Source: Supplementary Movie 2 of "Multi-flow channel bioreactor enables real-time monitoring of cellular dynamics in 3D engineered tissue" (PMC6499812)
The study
The authors built a bioreactor that holds several 3D tissue constructs under a confocal microscope, and use it to follow fluorescent cells over days under different flow conditions.

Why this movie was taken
To compare constructs with and without flow through them. Porous PLLA/PLGA scaffolds with fibrin were seeded with human adipose microvascular endothelial cells and unlabelled-in-this-view human dermal fibroblasts, kept static for 5 days, then moved to the bioreactor. Red shows endothelial cell fluorescence (the methods describe ZsGreen-expressing cells, so red is probably a display colour). Seven panels, one scaffold each: channels 1-4 (left) direct flow, 0.1 mL/min; channels 5-7 (right) control, medium passing through a nearby bypass channel. The eighth panel holds the clock. Frames are contrast-enhanced projections of confocal z-stacks, scanned hourly; the clock runs from day 7 + 0 h to day 7 + 89 h after seeding. Scale bar 250 µm.

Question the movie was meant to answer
How does the arrangement of endothelial cells change over these days, and does it differ between direct and bypass flow?

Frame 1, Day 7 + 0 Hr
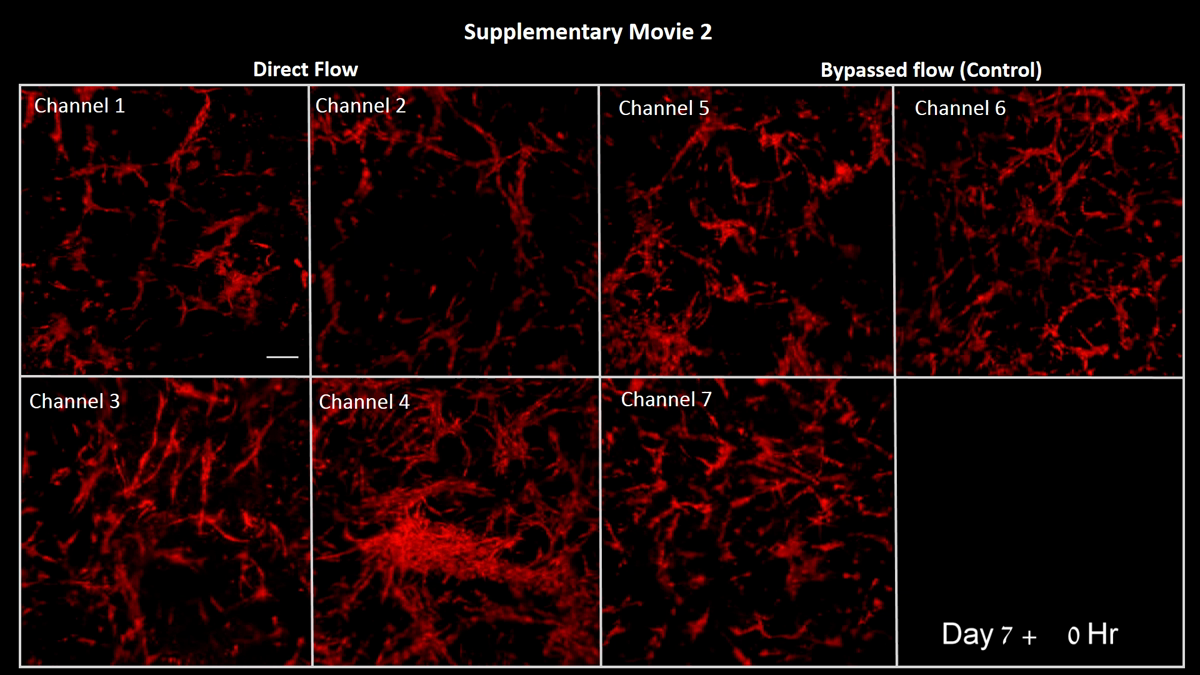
Each construct is a young vascular tissue in which human microvascular endothelial cells are assembling a network inside a porous polymer sponge filled with fibrin. In comparable co-cultures, endothelial cells elongate, migrate through fibrin, join end to end through VE-cadherin junctions and later form lumens. Fibroblasts, unseen here, supply VEGF and other growth factors, lay down matrix and can take on pericyte-like support. Flow can act on this through shear and interstitial drag, and by improving the supply of oxygen and nutrients; in a fibrin co-culture with fibroblasts, slow interstitial flow made vessel networks more perfusable (PMC9687519). The experiment asks whether medium passing through the tissue helps networks form or persist compared with medium bypassing it.

At day 7 the endothelial cells are already partly organised in both groups. Many are spindle-shaped and joined into short, branched cords, some curving around cell-poor spaces that are probably scaffold pores or struts. Direct-flow channels 1 and 2 hold sparse cords, channel 3 longer strands, and channel 4 a dense mat of elongated cells. Among the controls, channel 5 holds clusters already linked by cords around large cell-poor spaces, while channels 6 and 7 hold shorter segments and many separate cells. Because replicates already differ, probably through uneven seeding and perhaps earlier time in the bioreactor, each construct is best judged against its own start. Endothelial fluorescence alone cannot show whether these cords have lumens.

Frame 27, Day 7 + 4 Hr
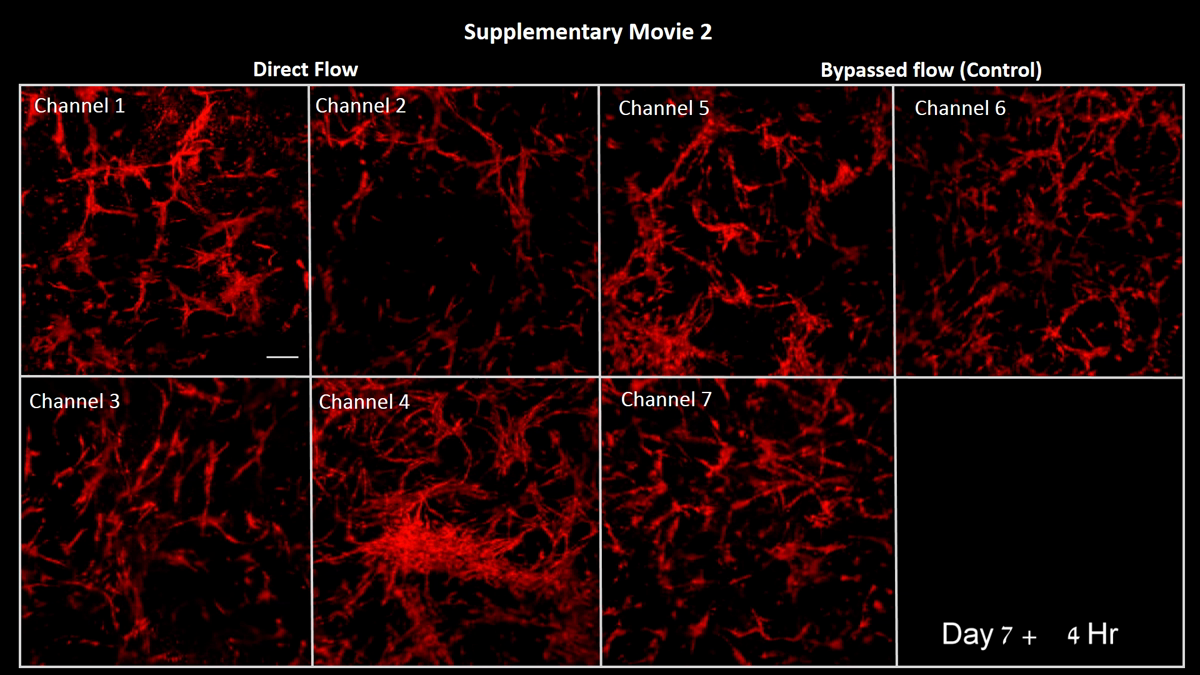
The endothelial cells keep most of their existing layout over these four hours, while a new link begins in a control. In channel 5, a slender cell lying in the cell-poor space beside the lower cluster is joined to that cluster by 4 h and points toward another group of cells across the gap. Endothelial cells in mouse aortic sprouts average roughly 7 to 21 µm per hour (PMC6594931), so closing a short gap in this time is feasible, probably by extending protrusions and pulling on the shared fibrin. Early linking therefore does not require direct flow. The fuller look of channel 5's other strands is mostly not new joining: all three controls shift by about a cell length in the first hour and channel 5 brightens by some 40%, as if the tissue were settling into the imaged depth.

Channel 1 seems to gain many cells and fine branches, but they appear within about an hour along cords that were already there, too fast for proliferation; a shift in imaged depth or display contrast is likelier. The fine specks near its upper cord could be debris or noise. Channels 2, 3, 4, 6 and 7 show only small rearrangements, so no flow effect is evident yet.

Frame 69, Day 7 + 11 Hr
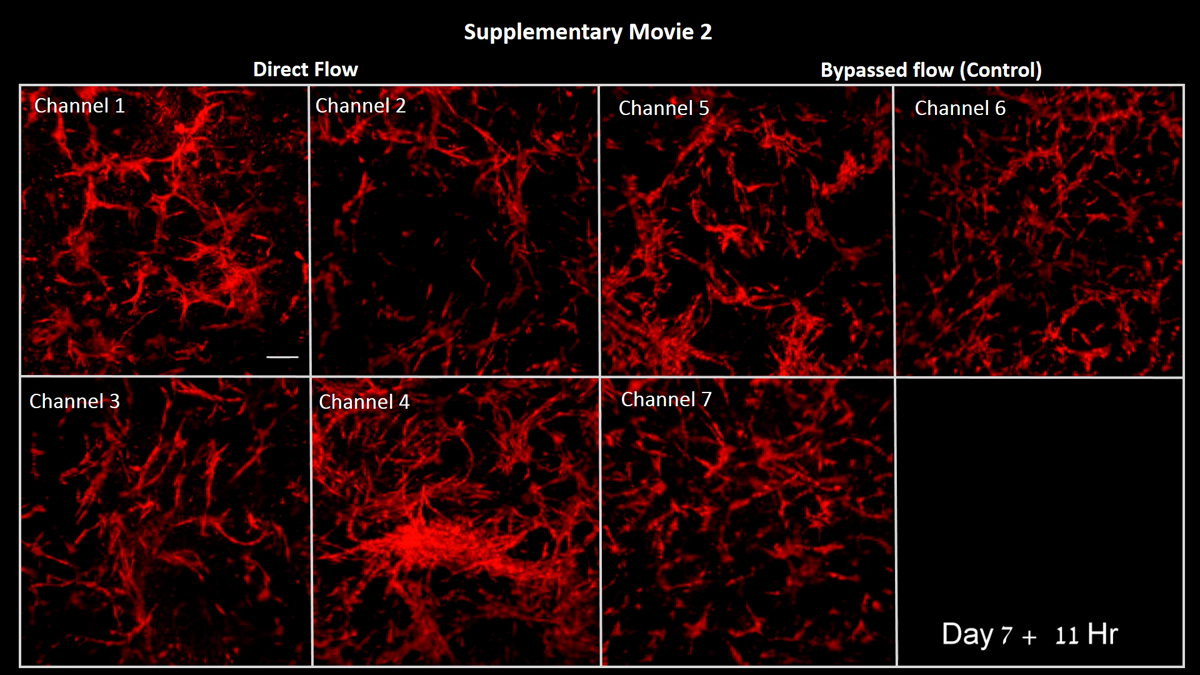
The endothelial cells mostly keep their main cords while individual cells shift and stretch along them, but control channel 5 completes a new bridge. The sprout that left its lower cluster reaches the group of cells opposite by about 7 h, so a thin cord now crosses the cell-poor space over about a fifth of the field's width, and it is still there at 11 h. Short sprouts also fan out from the lower clusters. A leading cell meeting cells across a gap, with followers stretching behind it, is the likeliest process; a lumen cannot be judged here.

Channel 1's branched cords hold their junctions for seven hours, which suggests stable cell-cell and cell-matrix attachment. In channel 2, more elongated cells appear along the lower margin of the large cell-poor space, some pointing into it, perhaps an early invasion of fibrin there. In channels 3 and 4, slender cells look denser around the existing aggregates; overall brightness fluctuates, so this is not proof of proliferation.

In channels 6 and 7 many cells remain short and separate. Direct-flow constructs look somewhat more cord-like than these two, but they largely started that way, and the clearest new link forms under bypass flow, so a flow effect is still unproven.

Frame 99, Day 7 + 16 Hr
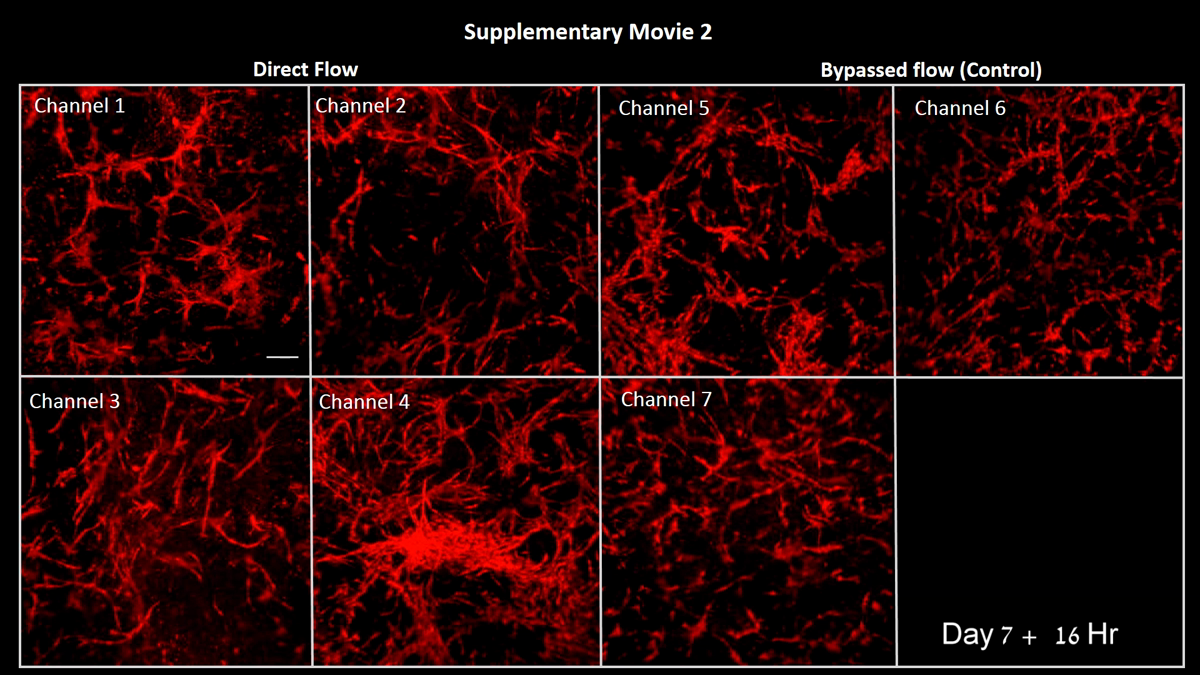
The endothelial cells are mostly consolidating their existing networks. Direct-flow channel 2 looks fullest, with longer, overlapping strands along the lower edge of the large cell-poor space and some slender cells pointing into it, which supports the earlier hint of recruitment at that edge. The centre still holds only scattered short cells, so invasion is limited. Much of the fuller look is not growth: signal rises by about half in channels 2 and 3 over these five hours, in place and together with diffuse haze, which fits more tissue entering the imaged depth or a change in signal better than new cells.

In channel 4, the dense mat keeps drawing in from its left end. The rounded gap on its right was there from the start and keeps its border of curved cells, so it is probably a pore or strut that cells wrap around, not a space they have just cleared. Channel 1 keeps its junctions. Control channel 5 keeps its new bridge, and channels 6 and 7 largely hold their layout, with many short, separate cells. The apparent gains under direct flow are weak evidence, because the signal changed at the same time.

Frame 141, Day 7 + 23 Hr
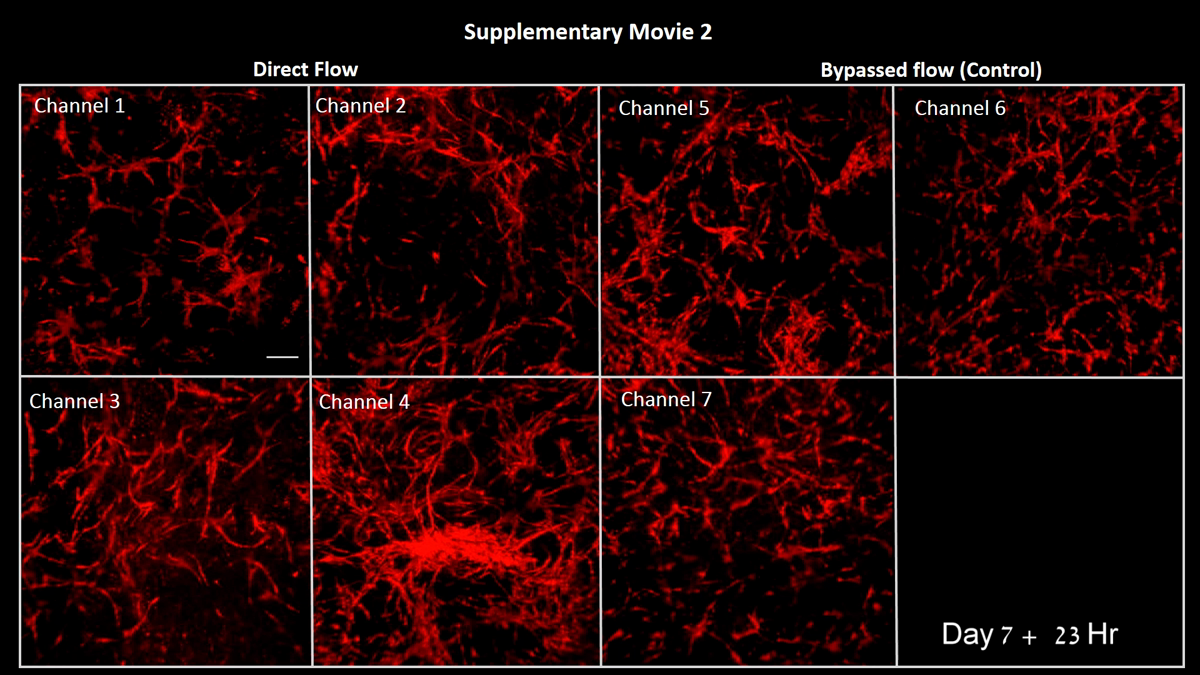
The endothelial cells mostly hold their established networks, and the clearest rearrangement is in direct-flow channel 4. Its central aggregate now looks more compact, and long, slender cells sweep toward it from the left in roughly parallel strands. A stalk on top of the aggregate joins the cells above it by about 22 h, making a continuous strand. Cells pulling on fibrin can align its fibres and guide neighbours along them, so traction is a plausible cause. The rounded gap beside this aggregate keeps its border, while a few curved cells now line its inner edge.

Channel 1 loses its fainter cells and fine branches, mainly after about 20 h, while the main cords stay in place. Uniform fading around unmoved cords suggests a change in depth or contrast more than regression, though some cell loss is possible. Channel 2 keeps its cords at much the same signal, and its centre stays sparse.

Control channel 5 grows a second thin, curved strand beside its lower cluster, whereas channels 6 and 7 keep their layout, with many short cells. New strands therefore appear under both conditions, and no consistent flow effect has emerged.

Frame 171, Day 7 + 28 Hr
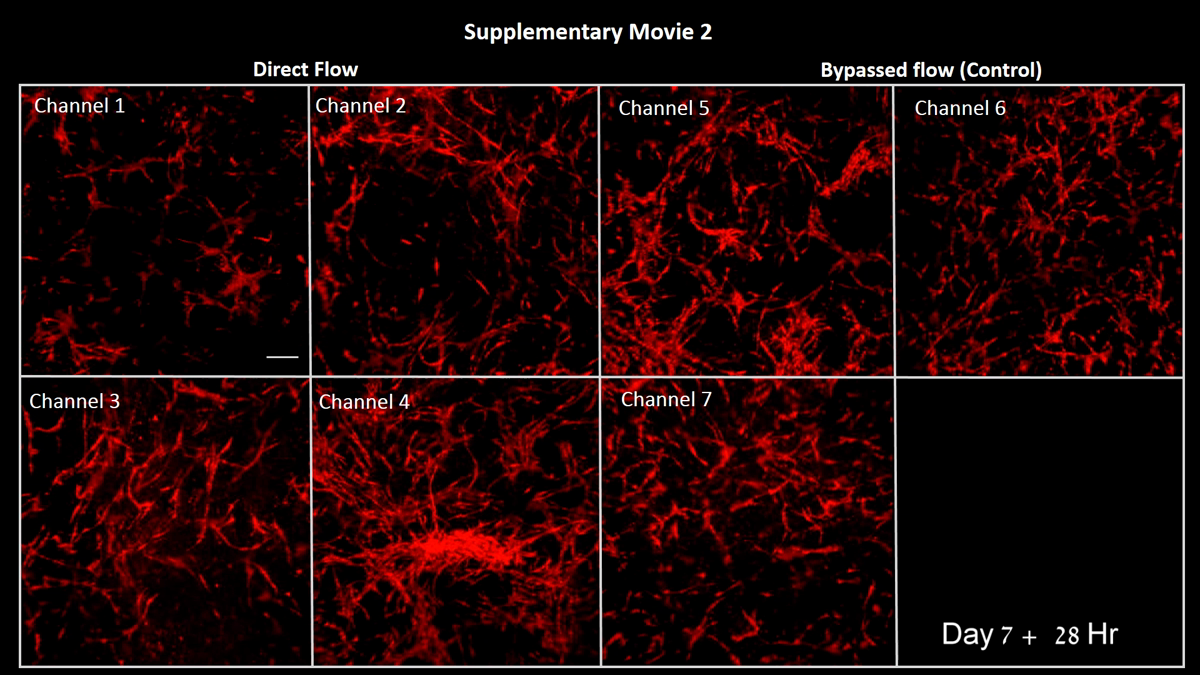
The endothelial cells continue slow, local remodelling, and both groups keep their main networks. In direct-flow channel 4, the central aggregate becomes slightly more compact and moves a little to the right, while the slender strand from the cells above still runs into it. Cells gripping shared fibrin probably draw neighbours inward, which extends the earlier traction idea, though slight dimming could exaggerate the compaction. In channel 3, individual elongated cells stand out better as the haze around them thins, so this is not clear growth. Channel 2's centre remains largely uncolonised, but one long cell now lies upright in it above the lower cluster, which extends protrusions toward it.

Channel 1's branched cords hold until the last hour, when the whole network dims in place. Such abrupt, shared fading fits a depth or contrast change better than vessel regression.

Control cells remodel too: in channel 5 the thin, curved strand beside the lower cluster becomes clearer, while its earlier bridge thins near the far end, so links can weaken as well as form. Channels 6 and 7 largely keep their short cells. Local linking therefore still does not distinguish direct from bypass flow.

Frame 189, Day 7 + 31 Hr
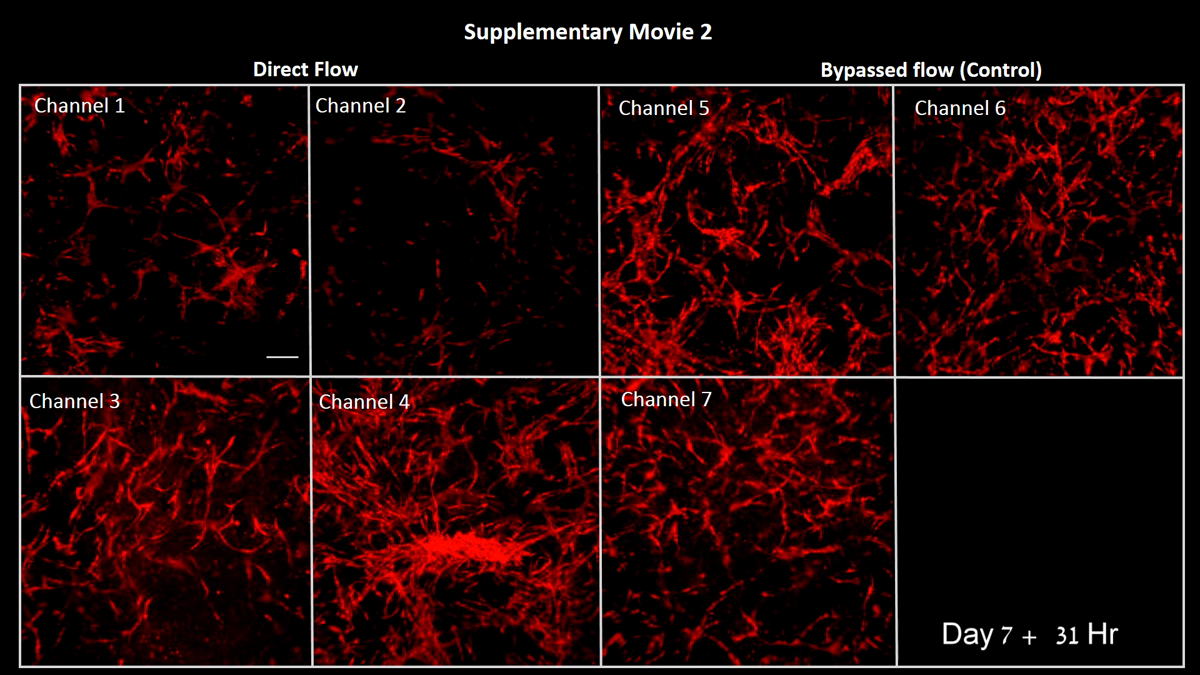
The endothelial networks stay essentially in place over these three hours, and the striking loss of signal in direct-flow channel 2 is probably not vessel regression. Its cords persist until the last hour, then dim almost everywhere at once, while parts of the upper and right-hand cords and a few central cells remain at their old positions. Retracting or dying endothelial cells would more likely round up, fragment or leave gaps one by one, so a change in imaged depth or signal is likelier. The left-hand cord nearly disappears, so some real detachment cannot be excluded until later frames show whether it returns.

Channel 1 offers a useful precedent: its dimmed network reappears within about an hour with the same junctions, supporting my earlier view that those cells were never lost. In channel 4, slender cells still converge on the compact aggregate, consistent with sustained traction on fibrin. Control cells in channels 5 to 7 keep their layout, so this interval adds no evidence of a flow effect.

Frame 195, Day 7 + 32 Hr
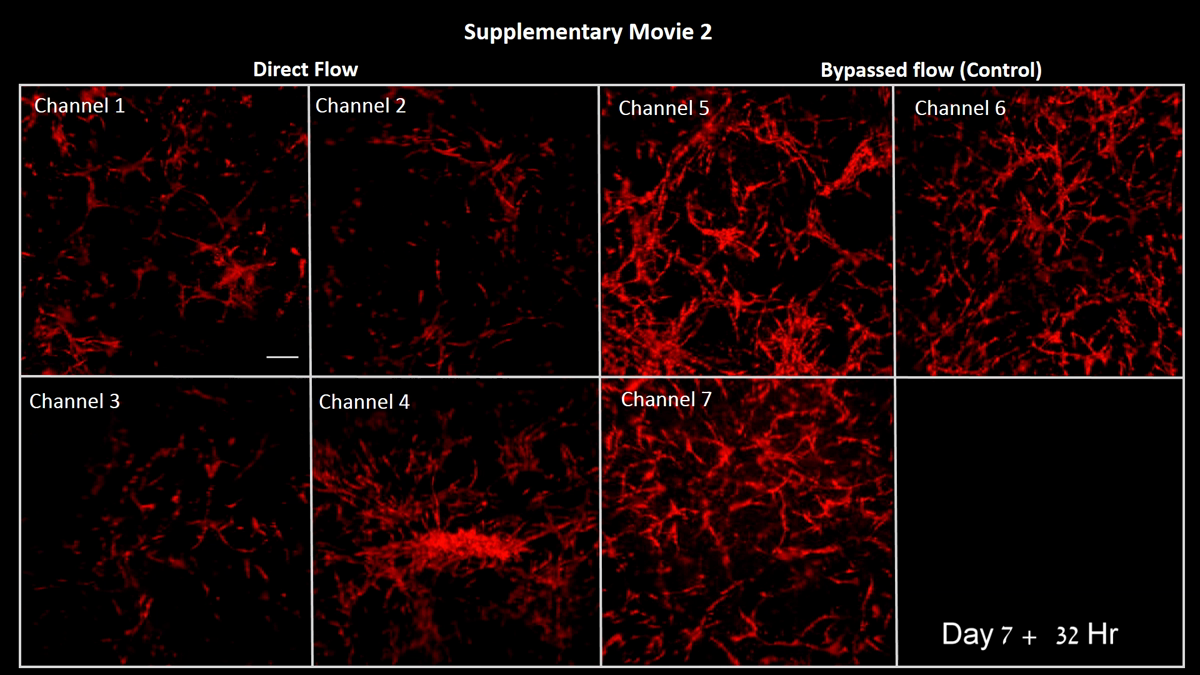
The endothelial cells in direct-flow channel 3 probably have not dismantled their network within this hour, even though about four fifths of its signal disappears. The forked cell group and the curved strands below it remain in place, but dimmer and broken into short pieces, while the haze and many cells toward the left margin vanish. Real regression would normally need cells to retract or die and would disturb their neighbours, so a change in imaged depth or signal is likelier. Channel 4 loses about half its signal too, mostly in its outer strands, and its compact core persists with slender cells still pointing toward it, so this is not evidence of further compaction.

Channel 2's left-hand cord has not returned, leaving some real loss possible there. Channels 2, 3 and 4 are separate scaffolds, yet all fade sharply within an hour of each other while the controls, which are held in a different bioreactor, do not. Three networks are unlikely to regress together so fast; a change in imaging or in the conditions of that whole bioreactor fits better, although the frames cannot say which. Controls 5 and 6 keep their layout, and channel 7 brightens without clear rearrangement. Comparing signal between groups at this moment would mislead.

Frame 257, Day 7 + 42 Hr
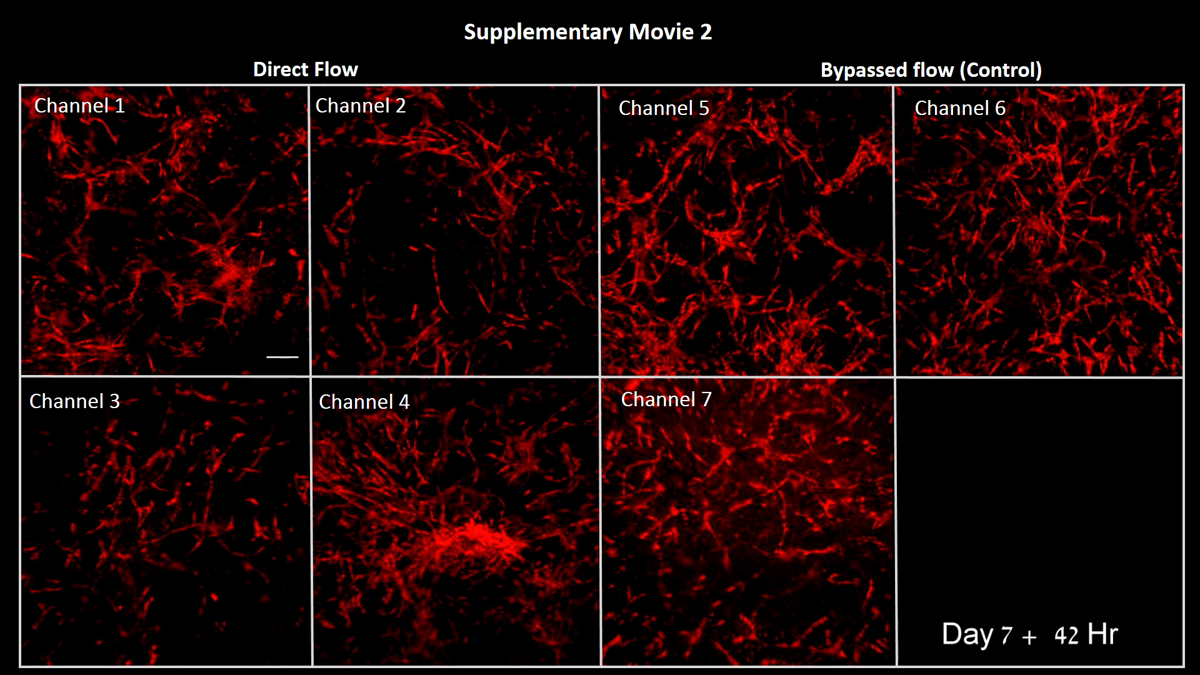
The endothelial cells in the direct-flow constructs largely survived the earlier dimming, because their networks return in place. Channel 2's left-hand cord gradually reappears along its old path, so the detachment I left open there is now unlikely. Channel 3's cells also partly return. Channel 1 keeps its main junctions, but its upper right cord has frayed into separate short cells. Recovery over several hours fits tissue coming back into the imaged depth, although some cells may also have migrated in or re-extended.

Genuine remodelling is clear in channel 4, where the elongated aggregate progressively draws into a shorter, arched mass with slender cells still fanning toward it. Uneven contraction of the fibrin, by endothelial cells and probably fibroblasts, could bend it this way. In channel 2, a line of end-to-end cells now runs from the lower cluster up into the cell-poor centre for about a fifth of the field's width and holds from about 33 h on, so limited invasion there looks real.

The controls build too. In channel 5 the thinned bridge re-forms as a thicker cord, and a second sprout grows down from a neighbouring node. Channel 6's cells lengthen, and those near its lower right begin to share a diagonal. Channel 7's lower cells dim as haze grows above, probably a depth change. Direct flow is not required for joining.

